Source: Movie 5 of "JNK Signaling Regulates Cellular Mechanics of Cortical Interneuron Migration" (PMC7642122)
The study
The authors grow explants of the medial ganglionic eminence (MGE, where many cortical interneurons are born) from E14.5 mouse embryos on a layer of dissociated cortical cells. They film the interneurons that migrate out, and test what the kinase JNK does in them using a drug or gene deletion.

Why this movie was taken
It is part of the drug experiments and looks closely at nucleokinesis, the movement of the cell body during migration. Interneurons carry Dlx5/6-Cre-IRES-EGFP and appear green; the cortical cells beneath lack this transgene. Two clips play one after the other: first control (title card "Control - Nucleokinesis"; vehicle, DMSO), then 20 µM SP600125, a pan-JNK inhibitor. Open arrowheads mark the cell body being followed. Live confocal z-series; the methods give 2 to 2.5 min between time points for high-resolution imaging, but the interval for this file is not stated. A clock is printed in the frames, reading 1:30:02 (apparently h:min:s) at the end. Scale bar 15 µm.

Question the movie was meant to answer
How do the cell body and its processes move and change shape over time in each condition, and does this differ between control and inhibitor-treated cells?

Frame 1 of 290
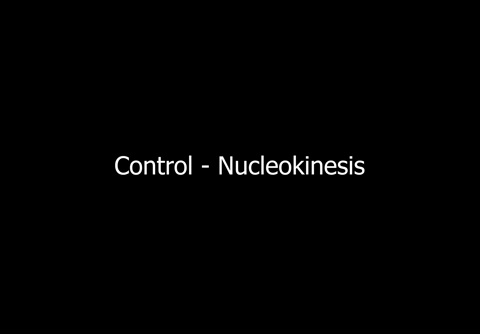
The system is a young cortical interneuron crawling out of an MGE explant over a layer of dissociated cortical cells. EGFP, expressed through Dlx5/6-Cre-IRES-EGFP, fills the interneuron and leaves the cortical cells unlabelled, so its soma and processes can be followed against the substrate.

From other work, these neurons move in two steps. A leading process extends and branches to sample the surroundings; then a cytoplasmic swelling, into which the centrosome and Golgi move, forms ahead of the nucleus. Actomyosin contraction, with myosin II enriched behind the nucleus, is required to drive the nucleus into that swelling, while microtubules add a more limited pull; the trailing process is then withdrawn [PMC4396449]. The soma therefore advances in jumps separated by pauses.

JNK phosphorylates microtubule regulators such as doublecortin and MAP1B, among other targets, so blocking it could plausibly disturb swelling formation, nuclear movement, branching or rear retraction. SP600125 inhibits all JNK isoforms but also changes other kinase pathways, Src among them, independently of JNK [PMC4200863], so a drug effect alone would not prove a JNK role; the gene deletion helps there.

No cell is visible yet: the title card only announces the vehicle-treated control. This clip should supply the baseline for jump length, pause duration and process shape against which the inhibited neuron will be judged.

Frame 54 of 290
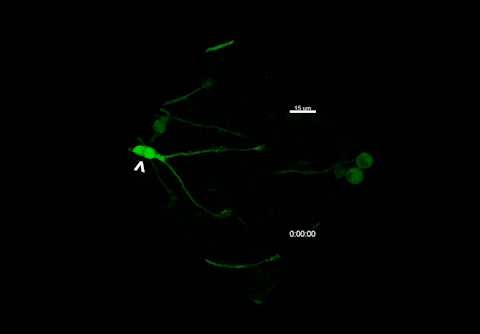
The control interneuron starts the recording (clock 0:00:00) polarised and already sampling two routes. Its leading process forks about 10 µm ahead of the marked soma into two thin branches, each roughly 50-60 µm long, with swollen tips that are probably growth cones. The more curved branch ends in a broader, splayed tip. Holding two branches at once lets the cell compare guidance and adhesion cues before committing its nucleus; in other studies, one branch is later kept and the other withdrawn.

The soma is elongated and appears two-lobed, tapering into the thicker stem before the fork. The front lobe could be a nucleus or a cytoplasmic swelling, or the pair could be two overlapping cells; EGFP fills the whole cytoplasm and cannot distinguish these. Short, thin extensions at the rear may be a trailing process. Neighbouring EGFP-positive somata and processes show that other interneurons share the field. This is a single starting point, so no nuclear movement can be claimed yet.

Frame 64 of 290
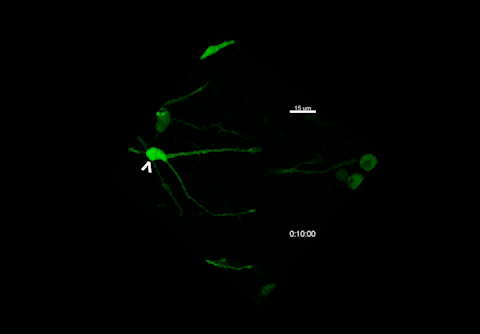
The control interneuron brings its cell body forward while the front keeps exploring. By 0:04 the rear lobe has emptied into the front one, leaving a compact, rounded soma and a thin trailing process. Over the next 6 min the soma edges up to the fork, which barely moves, so both branches now arise almost directly from it. The soma's centre advances roughly 6 µm, most of it early. This fits a nucleokinesis step, with rear actomyosin squeezing the cell body forward, probably alongside microtubule pulling. EGFP cannot show whether the nucleus crossed between lobes or was already in front and only rear cytoplasm followed. The merging makes two overlapping cells, raised earlier, less likely.

The curved branch meanwhile extends about 15 µm and its splayed tip narrows, probably as its growth cone advances. The straighter branch keeps nearly the same reach. Neither is withdrawn, so the cell has not visibly chosen a route.

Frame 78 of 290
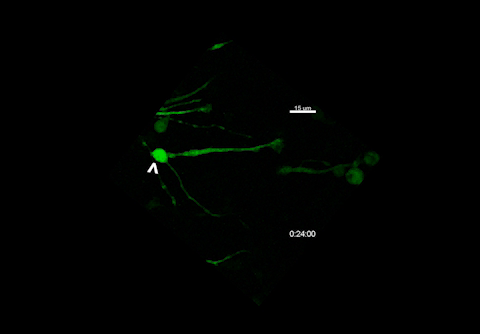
The control interneuron now appears to commit to one route, reshaping its front while the soma largely pauses. From about 0:14 the straighter branch lengthens by roughly 12 µm, thickens and opens a splayed growth cone. Over the same minutes the curved branch, which had been extending, thins and loses about 20 µm of its visible length. The coincidence suggests that cytoplasm, and probably microtubule support, are being redirected into the favoured branch. A faint strand lies just beyond the curved branch, but it already lay there at 0:00, before the branch had reached that point, so it is probably a separate neurite rather than a thread left by retraction.

A bulge at the front of the soma moves into the straighter branch and by 0:24 sits nearly 20 µm ahead, joined by a narrower neck. This is probably the cytoplasmic swelling that precedes nuclear movement, though EGFP cannot show the centrosome or Golgi inside it. The soma has rounded up and moved only 2-3 µm, mostly after 0:18, while the thin process trailing directly behind it is withdrawn. A second thread at its back persists and becomes beaded. The nucleus may therefore be poised for a larger step.

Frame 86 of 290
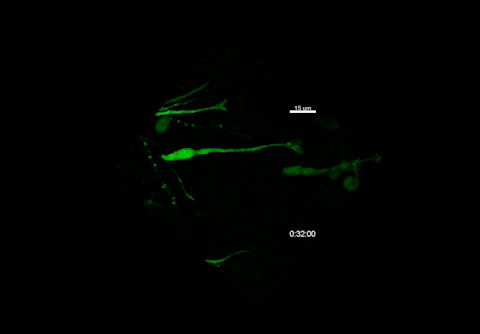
The control interneuron now makes the larger step, and its cell body passes the fork into the favoured branch. It barely moves until 0:28, then elongates into the neck by 0:30. By 0:32 its centre is roughly 13 µm farther on than at 0:24, with about 10 µm gained in the last 2 min. Its front reaches about where the swelling stood at 0:24, supporting the idea that the swelling prepares the nucleus's path. The tapered rear suggests a soma squeezed through a narrow passage, probably by actomyosin contraction behind the nucleus with some pulling from ahead; EGFP cannot separate these forces.

The growth cone advances about 10 µm, so front extension and soma movement overlap. The curved branch shortens by a further 15-20 µm and now joins behind the soma, confirming the choice of route.

The beaded strand left behind runs unbroken past the soma's old position and stays put as the cell leaves, so it is probably a separate neurite against which the soma had been lying, not part of this cell's rear.

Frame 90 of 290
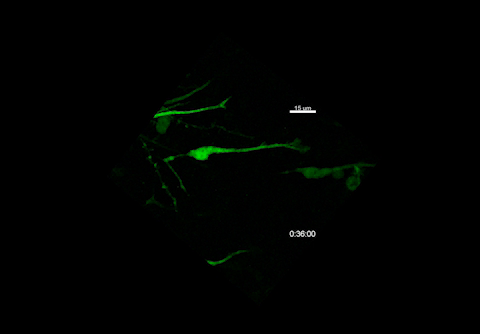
The control interneuron completes its nuclear step by clearing its rear. By 0:34 the tapered back has emptied forward by about 12 µm, leaving a thin trailing process and a compact soma about 6 µm farther on. Over the next 2 min the soma advances only about 4 µm, so it is slowing. This order fits actomyosin squeezing the rear cytoplasm after the nucleus, although no force is measured here.

The rejected branch now hangs from the trailing process through a small swelling at the old fork, and loses about 5 µm, mostly after 0:34. Yesterday's leading branch is thus being recycled as part of the rear.

Ahead, the growth cone gains only about 4 µm and splits into two lobes, so the soma is catching up with it. By 0:36 the soma tapers into a thickened stem, perhaps the start of another swelling. A neighbouring interneuron also moves its soma roughly 10 µm and leaves a thin tail, so this sequence is not unique to the marked cell.

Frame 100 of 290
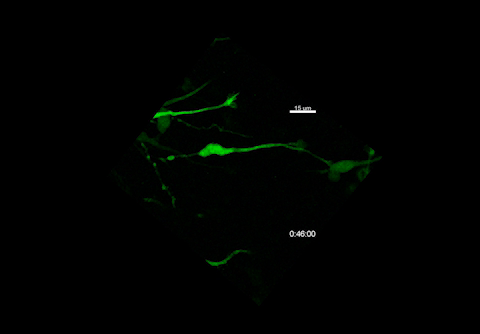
The control interneuron finishes removing its old branch and, after a short pause, begins another step. The rejected branch shortens fast: it is still a long thread at 0:38, a stub of about 7 µm at 0:40, and gone by 0:42, leaving a swelling at the old fork that stays as a bead on the trailing process. Its cytoplasm was probably reabsorbed there.

The soma hardly moves until about 0:42, while a bulge builds just in front of it. The cell body then fills that bulge and elongates, its centre advancing about 6-7 µm, mostly after 0:42. This repeats the earlier swelling-then-soma order, although the bulge lies much closer and the move is smaller and more gradual.

At the front, the two lobes of the growth cone become unequal branches. One thins and extends roughly 15 µm until it reaches, at least in projection, the neighbouring interneuron's soma; the other stays put and shrinks. The cell is thus branching by growth-cone splitting, and real contact with the neighbour cannot be confirmed. That neighbour has itself moved nearly 20 µm ahead.

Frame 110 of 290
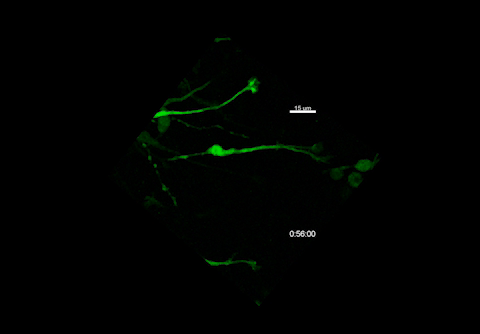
The control interneuron pauses again, using the time to clear its rear and rebuild its fork. Between 0:46 and 0:56 the soma's centre barely moves, but its back draws in by about 5 µm and the cell body rounds up behind a short bulge at the base of the leading process. The bead at the old fork flattens and shifts roughly 7 µm toward the soma as the trailing process shortens. Rear contraction thus outlasts the step, and the bulge may be the next swelling, although EGFP cannot identify the organelles inside it.

At the front, the branch that seemed to be shrinking recovers, growing about 8 µm mostly after 0:54, so it had not been rejected. The other branch thickens and splays at its tip but hardly advances; the neighbouring soma moves on by about 12 µm and leaves a gap, so any contact was transient. With two branches now similar in reach, the cell is probably sampling two routes again before its next step.

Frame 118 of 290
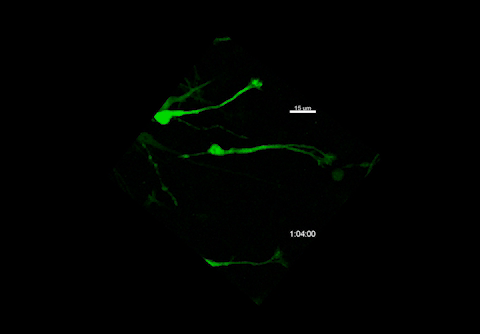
The control interneuron stays in its pause: its soma moves less than 1 µm in 8 min while its two ends keep remodelling. The trailing process draws in its far end by about 6 µm, with its bead almost fixed. The bulge ahead of the soma persists to 1:02, then flattens as the leading-process base thickens. Cytoplasm has probably spread forward, so a bulge does not trigger a step at once.

At the front, the straighter branch extends roughly 10 µm and bends toward the other, which gains no reach. Their splayed tips now lie together, so they are testing nearly the same ground, a weaker case for two distinct routes.

Other control interneurons are out of phase. One brightly labelled soma enters at the field edge between 0:58 and 1:00 behind an already extended leading process whose growth cone hardly advances, fitting a rapid nuclear step. Another cell's growth cone advances about 16 µm and divides into two by 1:04, again showing branching by tip splitting.

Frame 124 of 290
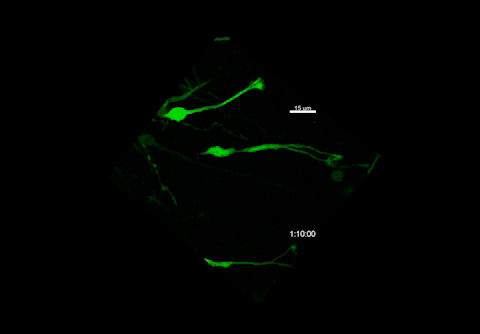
A neighbouring control interneuron gives the cleanest view yet of swelling-then-nucleus movement. A swelling gathers in its leading process by 1:06 and, by 1:08, sits about 10 µm ahead, joined by a thin neck, while the soma stays put. Within the next 2 min the soma jumps roughly 9 µm to where the swelling stood. Its growth cone gains only 1-2 µm, so the jump does not need matching tip advance. This fits a nucleus driven into the swelling; in other work the main force is actomyosin contraction behind the nucleus, with limited microtubule pulling [PMC4396449], but EGFP shows neither.

The marked interneuron ends its pause more gradually. Its trailing process draws in by about 12 µm and its bead disappears by 1:06, while the soma elongates forward and its centre shifts only about 1 µm. A narrowing now separates the soma from a thickened leading-process segment, probably a new swelling and the setup for a larger step. Both front branches creep ahead together, so neither is being rejected.

In a third cell, one daughter branch of the split growth cone extends about 9 µm while the other loses its splayed tip, suggesting a choice is beginning.

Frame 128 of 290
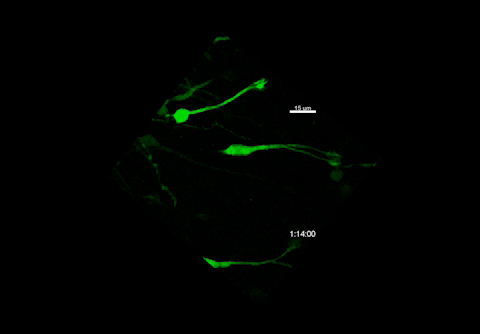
The marked interneuron takes the larger step it had been setting up: its soma moves about 12 µm into the thickened leading-process segment, supporting the reading of that segment as a swelling that prepares the nucleus's path. By 1:12 the neck has gone and a compact soma abuts the segment. The broad back of the soma comes forward by about 7 µm, the same as its centre, while the thin tail behind draws in by about 9 µm. By 1:14 the cell body elongates into the segment as the rear slows. Front and rear thus moved together within one 2 min interval. Rear withdrawal during the step, rather than only afterwards, fits actomyosin contraction behind the nucleus, though EGFP shows no force and cannot say which end started. The fork and both branch tips hardly move, so the soma closes on a nearly stationary front and no route is yet chosen.

The bright neighbour, having jumped earlier, now rounds up. Its soma gains only 2-3 µm while its tapered rear thins to a fine beaded thread, the same ending as the marked cell's earlier step.

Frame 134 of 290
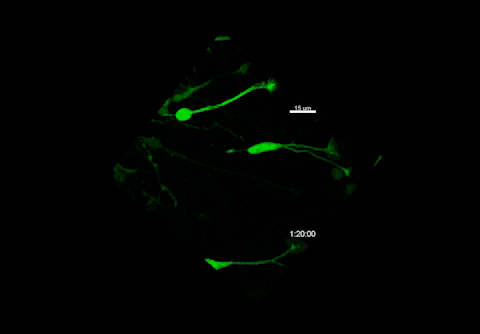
The marked control interneuron carries the same step through to the fork. Its soma advances another 14 µm or so, fastest between 1:14 and 1:16. The front of the cell body now abuts the fork, which has not moved, so the soma has used up the stem ahead of it.

The thin rear lags this time: it is still a long taper at 1:16, then empties by 1:18, leaving a thread and a nearly fixed bead. The cytoplasm in the tail therefore need not move with the cell body at every moment. This does not show that pulling from ahead drives the step, because myosin II could contract close behind the nucleus while the tail stays attached.

One branch opens a broad, fan-like growth cone without gaining reach, while the other extends about 8 µm, mostly after 1:18. The tips now diverge, restoring a real choice of route.

The bright neighbour shows the opposite phase: its growth cone advances about 6 µm while its rounded soma barely moves. In the third cell, the lesser branch shortens by about 4 µm as the other splays, supporting the choice suggested earlier.

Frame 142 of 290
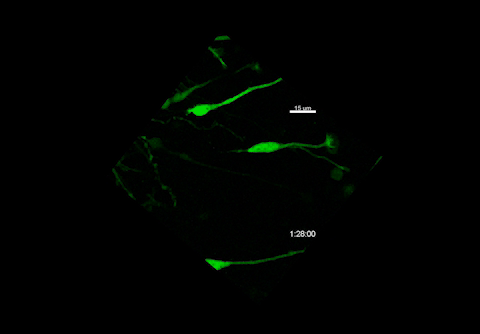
The marked control interneuron pauses at its fork: its soma barely moves in 8 min and its trailing bead thins into a short taper. Its front begins to favour one route. The fan-tipped branch keeps its broad growth cone, while the other loses its splayed tip by 1:26 and thins, probably as cytoplasm is redirected, although it is not yet shorter.

The bright neighbour stays round and still until 1:26 while its trailing process shortens from about 8 to 3 µm, then its soma jumps roughly 10 µm by 1:28. The leading-process base thickens beforehand, but no separate swelling on a thin neck appears, so its form varies between steps of one cell. Early rear withdrawal again fits actomyosin contraction contributing to the step. Its growth cone advances at least 5 µm and leaves the imaged field, so its disappearance is not collapse.

In the third cell, the lesser branch is gone by 1:24 while the favoured one extends out of view, completing the earlier choice.

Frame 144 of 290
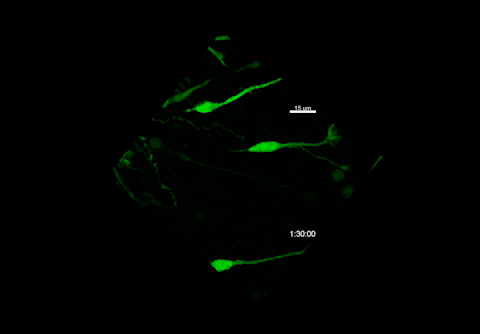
The marked control interneuron remains paused at its fork while its front keeps exploring: its soma shifts less than 1 µm in 2 min, but the fan-like growth cone sends a lobe about 5-6 µm to one side, probably through local actin-driven protrusion. The thinner branch keeps its reach and regains a small swelling at its tip. That weakens the earlier reading that this branch was losing out, so the choice of route stays open.

The bright neighbour is slowing after its jump. Its soma gains only about 3 µm while the broad rear narrows to a short trailing process, again fitting rear contraction that outlasts the main step. A third interneuron brings its soma about 2-3 µm farther into the field behind a long leading process.

At 1:30 this clip should be near its end. The control baseline is thus intermittent soma steps, variable swelling shapes, and branches that keep remodelling through the pauses.

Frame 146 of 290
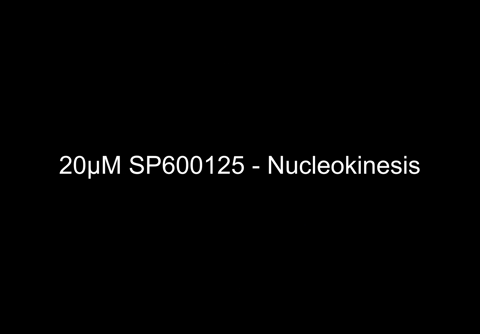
The system switches from vehicle-treated interneurons to interneurons exposed to 20 µM SP600125. No cell is visible yet, so nothing can be said about the drug's effect. The inhibited neuron will presumably be a different cell, making this a comparison between cells rather than a before-and-after test.

The control sets the terms. Its marked soma made four steps of very unequal size, roughly 6, 23, 8 and 26 µm. The pauses between them were just as uneven, about 18, 5 and 22 min, with growth-cone splitting and branch turnover continuing meanwhile.

Different faults would leave different signs. If JNK supports coupling of the nucleus to the swelling, swellings might form without the soma following, or soma steps might be short. If it supports actomyosin contraction, steps might be weak and the rear might stay long and tapered. If it acts mainly on the leading process, branching or growth-cone turnover should change. Because control steps and pauses vary so much, one slow or paused interval will not be enough to show a defect.

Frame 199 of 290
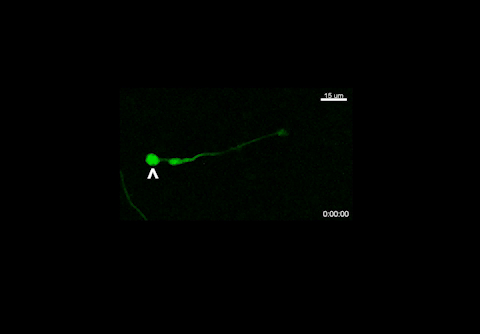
The SP600125-treated interneuron begins its recording (clock 0:00:00) polarised and apparently poised for a step. A compact, round soma about 8 µm across sits behind a swelling in its leading process, whose centre is roughly 13 µm ahead and joined by a thin neck. This resembles the arrangement seen before control jumps, so JNK inhibition has not prevented a swelling from being present, although it could have formed before the drug acted. EGFP cannot show whether the centrosome and Golgi are inside it.

The leading process reaches about 75-80 µm and ends in a small growth cone, with no clear branch, whereas the marked control cell began with a fork. One starting image cannot make that a drug effect, since control branches came and went. No trailing process is evident, so the rear is not obviously failing to retract. The useful test now is whether, and how soon, the soma follows its swelling. Only a separate neurite shares the field, so there are few other cells for comparison.

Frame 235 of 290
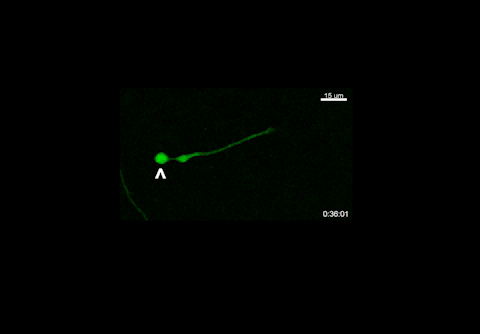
The SP600125-treated interneuron keeps its swelling but its soma barely follows it. The soma makes one small step of about 3-4 µm between 0:06 and 0:12, nearly closing the neck, then stays within about 1 µm for the next 24 min. By 0:30 the swelling has gathered into a compact bulge farther ahead and the neck has lengthened again, so its lead over the soma is restored. The soma's net gain is about 5-6 µm in 36 min; the marked control soma covered roughly 30 µm in the same time.

Swelling position and nuclear movement therefore seem poorly coupled, perhaps because microtubule pulling or rear contraction is too weak. The soma stays round with no long rear taper, arguing against a tethered trailing process.

The leading process remains unbranched and its tip loses about 6-7 µm overall, despite a brief splaying of its growth cone near 0:24. Weak traction at the front could also contribute. This is one cell, and off-target drug effects or poor health remain possible.

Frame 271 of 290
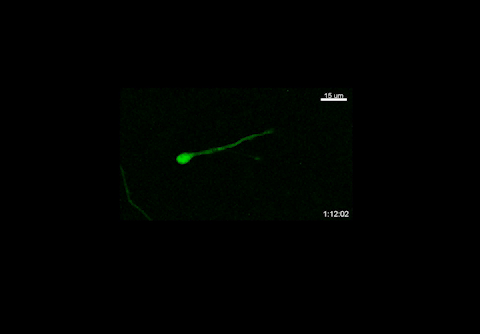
The SP600125-treated interneuron finally makes its delayed nuclear step: between 0:36 and 0:42 its soma moves roughly 9-10 µm and merges with the swelling. A blunt rear corner remains at 0:42 and draws in by 0:48. This softens the earlier uncoupling reading: the machinery that brings the soma to its swelling still works, and the rear still clears, but only after a long wait. Afterwards the soma creeps just 3-4 µm in 30 min. A weaker swelling moves ahead at 0:54-1:00, then spreads out without a jump following. The total is about 18 µm in 72 min, against roughly 50 µm in the control cell.

The main growth cone splays and shrinks repeatedly without net gain, so the leading process shortens as the soma catches up. From about 1:02 a faint, diffuse tip appears beside it; it is clearly splayed by 1:06, and by 1:12 it has narrowed and advanced about 10 µm on a very thin strand that seems to join the shaft. This is probably a new side branch rather than a tip split, so branching is not abolished, although a process from an out-of-focus cell is possible.

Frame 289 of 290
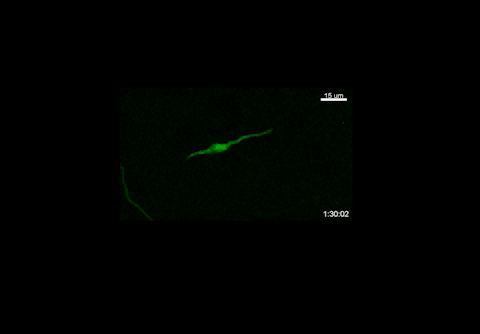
The SP600125-treated interneuron makes its largest nuclear step, after gaining under 1 µm between 1:12 and 1:20. The swelling earlier read as spreading out gathers again by 1:18, about 20 µm ahead on a thinned neck. The soma then squeezes into the neck, two-lobed at 1:24, and covers roughly 20 µm by 1:30, more than half of it in the last 4 min, reaching about where the swelling stood. This resembles the larger control steps, so the inhibited cell can still couple swelling to soma.

The rear lags: its end advances only about 6 µm, leaving a trailing process roughly 12 µm long. Control rears also lagged at times, so this does not show failed contraction, and EGFP cannot identify the driving force.

The side branch dims after 1:14 and its tip is lost by about 1:20, while the main growth cone splays then narrows without net gain. The soma's total is about 39 µm, against roughly 70 µm in control. Both step size and waiting contribute: this cell's steps were about 4, 10 and 20 µm, with waits of about 24 and 38 min, whereas the control made four steps of about 6-26 µm with waits of 5-22 min. One cell per condition cannot establish a JNK effect.

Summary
Migrating interneurons explore with a leading process and bring up the soma intermittently, often into a swelling formed ahead of it. In other work, actomyosin contraction behind the nucleus is the required force and microtubule pulling is limited [PMC4396449]; EGFP shows only the shape changes.

The control cell chose one of two branches (0:14-0:24), moved its soma past the fork (about 23 µm, 0:28-0:36) and resorbed the other branch by 0:42. After a smaller step (0:40-0:48) it paused for about 20 min while its growth cones remodelled, then moved roughly 26 µm (1:10-1:20) and paused again. A neighbour jumped about 9 µm into its swelling at 1:08-1:10.

The SP600125-treated cell began with a swelling already present, but its soma gained only 5-6 µm in 36 min. It stepped 9-10 µm at 0:36-0:42, crept until about 1:20, then moved roughly 20 µm by 1:30. Its leading tip made no net advance, and a probable side branch was visible from about 1:02 to 1:18.

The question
The movie answers partly. It clearly shows how soma and processes move in each cell. Control steps appear in frames 78-90 and 124-134, with growth-cone splitting and branch turnover in frames 86-118. The inhibited cell forms swellings and can make a large step: frames 199-235 show the stall, 235-271 the delayed step and 271-289 the large one. Net soma movement was about 39 µm, against roughly 70 µm in control. The treated cell made fewer steps, two of them small, and waited up to about 38 min, against up to 22 min in control. It also branched less and ended with a trailing process roughly 12 µm long (frame 289), though control rears lagged at times too. With one marked cell per condition, and a drug that changes other kinase pathways [PMC4200863], the movie cannot establish a JNK effect. The study's own JNK-deletion movie (Movie 8) is captioned as nucleokinesis at a higher rate than control, so the long waits here may not come simply from loss of JNK in the interneuron.

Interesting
1. The treated cell's swelling moved ahead without its soma (0:12-0:30), and a later one spread out and regathered before the large step (0:54-1:18). In the study's centrosome movie (Movie 9), treated cells also form swellings, but the centrosome stays at the soma and ends up in the trailing process as the soma moves on. A swelling without its centrosome might therefore be a poor target for the nucleus; whether that applies to this cell is a guess. Confidence is low to moderate. Measure swelling-to-step delays together with centrosome position in many cells, and repeat in JNK-deleted neurons.

2. The treated soma advanced on a non-advancing tip, so its leading process shortened from 75-80 µm to roughly 30 µm. Front extension and soma movement may be separately controlled, with JNK possibly supporting the former. The shortening is clear; its cause is not. Track tip and soma together, with actin and adhesion reporters and drug washout.

3. In control, the thin rear drew in along with the soma at 1:10-1:12 but lagged at 1:14-1:16, emptying only by 1:18. The tail may thus clear independently of the nucleus's own movement. Confidence is moderate for the lag, low for any force, since 2 min sampling cannot show which end moved first. Image myosin II and microtubules faster, and inhibit each locally.

